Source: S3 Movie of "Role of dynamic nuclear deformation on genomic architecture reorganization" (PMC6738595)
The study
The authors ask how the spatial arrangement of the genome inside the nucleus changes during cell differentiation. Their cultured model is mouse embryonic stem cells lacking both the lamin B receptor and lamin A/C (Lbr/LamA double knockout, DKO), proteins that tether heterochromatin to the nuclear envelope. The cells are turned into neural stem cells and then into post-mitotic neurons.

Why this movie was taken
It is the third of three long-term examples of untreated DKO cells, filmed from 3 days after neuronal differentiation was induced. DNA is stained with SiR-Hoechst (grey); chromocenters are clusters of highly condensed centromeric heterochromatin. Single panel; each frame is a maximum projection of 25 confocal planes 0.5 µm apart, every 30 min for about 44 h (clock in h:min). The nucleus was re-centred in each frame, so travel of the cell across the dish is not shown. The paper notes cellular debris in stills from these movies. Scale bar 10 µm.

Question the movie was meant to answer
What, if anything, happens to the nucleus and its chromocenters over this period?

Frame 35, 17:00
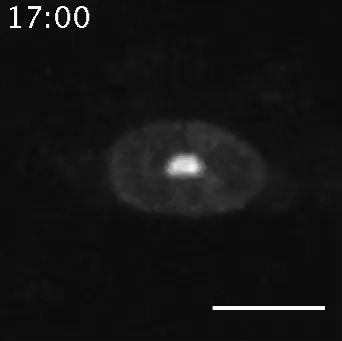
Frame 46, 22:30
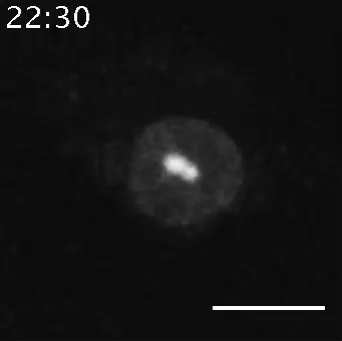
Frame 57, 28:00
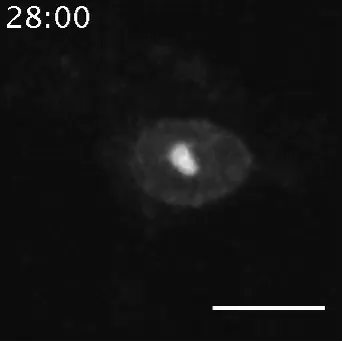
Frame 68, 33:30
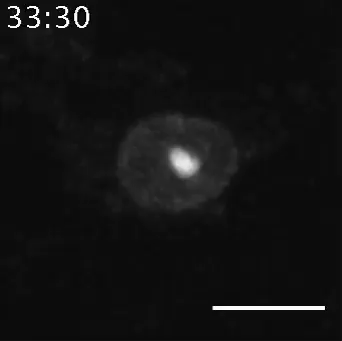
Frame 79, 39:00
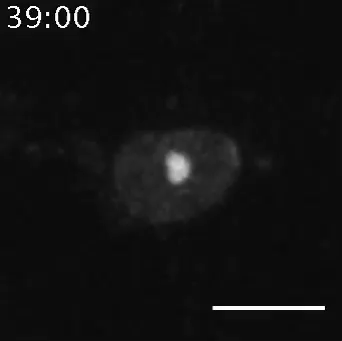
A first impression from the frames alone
Chromatin turns while the oval outline keeps its direction, so rotation is not rigid (possible tank-treading of a soft nucleus). Seen: at 17:00 the joined chromocenter lies along the long axis of the oval nucleus; by 21:00 it has turned clockwise to lie across it, while the oval keeps nearly the same long axis. Late in the movie the body and a denser edge patch travel together through roughly a full turn (earlier notes, 35:00 to 42:00), yet at 34:30, 37:00, 39:00 and 43:30 the outline, when elongated, keeps a broadly similar long axis. A rigid oval would carry its long axis round with its contents. Inference: cytoskeleton or cell shape sets the outline, and a lamin A/C-deficient envelope and its chromatin circulate through it, or the interior slips inside the envelope early on. Continuous circulation would shear chromatin cyclically, a different way to stir chromocenters than squeezing. The earlier notes call this whole-nucleus rotation without drawing this consequence. Limits: the nucleus is nearly round at 36:00 and 42:00, and the body's axis is known only modulo 180 degrees at 30 min sampling.

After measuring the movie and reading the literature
Nucleus turns fully; its oval outline does not
In one of three long-filmed mouse neurons lacking lamin A/C and the lamin B receptor, all the trackable DNA in the nucleus turned through one full circle in about seven hours while the slightly oval outline kept pointing the same way.

A nucleus that rotates is usually treated as a solid disc whose contents and outline turn together. In this cell, for about seven hours, they do not. This was seen as a full turn in 1 of 5 movies examined, so it is a single-cell finding.

Between 35:00 and 42:00 a dense patch at the nuclear edge travels clockwise right around the rim. Peripheral chromatin texture turns 402 degrees, the fused chromocenter's axis 391 and its off-centre position 433, with 14 of 14 texture steps in one direction; the long axis of the oval ends 3 degrees from where it began. The patch and the offset have a direction, so this is not an end-swap. Averaged in the laboratory frame the elongation stays aligned (0.95); in the chromatin's frame it vanishes (0.14-0.17), the opposite of a rigid oval. The turn then partly reverses, with the outline again little changed.

The microscope does not explain it. Debris is not stretched along that axis, the cytoplasmic haze keeps its direction, and another cell's outline is fixed at 39 degrees.

The reader's early example, 17:00 to 21:00, is weaker. The chromocenter axis does turn across the oval, but chromatin texture is trackable in only 1 of 17 pairs. Early slip of the interior is not supported; where tracking works, inner and outer chromatin turn together.

The likeliest reading is that the cell holds or remakes the outline of a soft nucleus as it turns. Affine turning predicts the texture somewhat better on average (0.48 v 0.41, p=0.03), though worse in 5 of 15 pairs, and the chromocenter looks longer when it points along the oval. Both are suggestive only. The decisive tests (labelled envelope, faster 3D imaging, wild-type or rescued cells) cannot be run here. Tank-treading proper, dependence on lamin A/C or LBR, and any stirring of chromocenters are therefore untested; the turn comes long after fusion.

Replication is thin. S2 keeps its outline axis (R=0.98) while its chromocenter axis wanders (R=0.15) for part of the film, without a traceable turn, and both S1 and S2 have stretches with no fixed axis. The two actin movies show little rotation, and in S6 outline and texture move together.

The paper names rotation with deformation only for the actin movies and, in what I read, does not compare outline with contents. Rotation in migrating neurons is known, and chromatin studies may subtract it as rigid. I found no report of chromatin turning under a fixed oval outline, but two classic rotation papers could not be opened.

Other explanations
1. Chromatin slides inside a stationary envelope, about 0.15. For: two chromatin tethers are missing; no envelope label. Against: peripheral and inner chromatin turn equally, with no graded slip; slip at the envelope itself is untested.
2. Rigid oval rotating, <0.03. Against: elongation averages out in the chromatin frame (0.14-0.17) but not in the lab frame (0.95). For: rigid mapping fits as well or better in 5 of 15 pairs, mostly small differences.
3. Image stretch, scan or re-centring artefact, about 0.02. Against: debris, haze axis, S2 orientation.
4. Depth tilt or end-swapping, about 0.05 for frames 71-85: the edge patch goes right round the rim, and offset and axis agree. For frames 35-43 tilt, re-pairing of two bodies or independent chromocenter motion is not excluded.
5. Shape merely fluctuating about the cell axis in a nearly round nucleus that turns. This is close to the favoured view (the oval does not belong to the turning body) but involves no steady surface circulation; 30-min frames cannot separate them.

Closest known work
Nearest opened: PMC7080992 (review, rotation passage): nuclei rotate frequently in migrating cerebellar granule neurons, attributed to opposing microtubule motors (citing Wu 2018). Same: rotation in migrating neurons. Left as new: chromatin completing a turn while the outline axis stays fixed; the passage does not address that.
PMC6738595 (source, opened): same cells; names rotation with deformation in actin movies; no outline-versus-contents comparison found.
PMC11310688 (rotation passages): Nesprin-2 loss lowers nuclear rotation in granule cells; rotation said to help manoeuvre through narrow spaces.
PMC4560783 (rotation passages): lamin A loss raises chromatin mobility; in-plane rotation is removed as rigid.
PMC9376816 (passages): nuclei deform like drops; lamin A/C-null nuclei become extremely deformed; no turning inside a fixed outline in those passages.
PMC3972233 (rotation passages): cites dynein-driven nuclear rotation (Levy and Holzbaur 2008).
Not opened: PMC2819424 (Levy and Holzbaur; not available) and Wu 2018 (not found); either could describe outline behaviour.

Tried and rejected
Chromatin tracking in frames 33-49: 1 of 17 pairs above the null, so the early claim rests on the chromocenter axis alone. Inner/outer slip: none found. Frames 51-56: rim, axis and offset disagree (+186, -13, +392 deg), so not used. First segmentation of S1/S2 failed on debris and haze, redone; texture correlations were mostly too low to give rotation. Image stretch: rejected. Actin movies as replicate: failed, little rotation, and S6's outline follows its texture. Rigid v affine: affine better in 10 of 15, worse in 5. Ten literature searches found no paper on turning under a fixed outline; they cover titles and abstracts of open papers only.

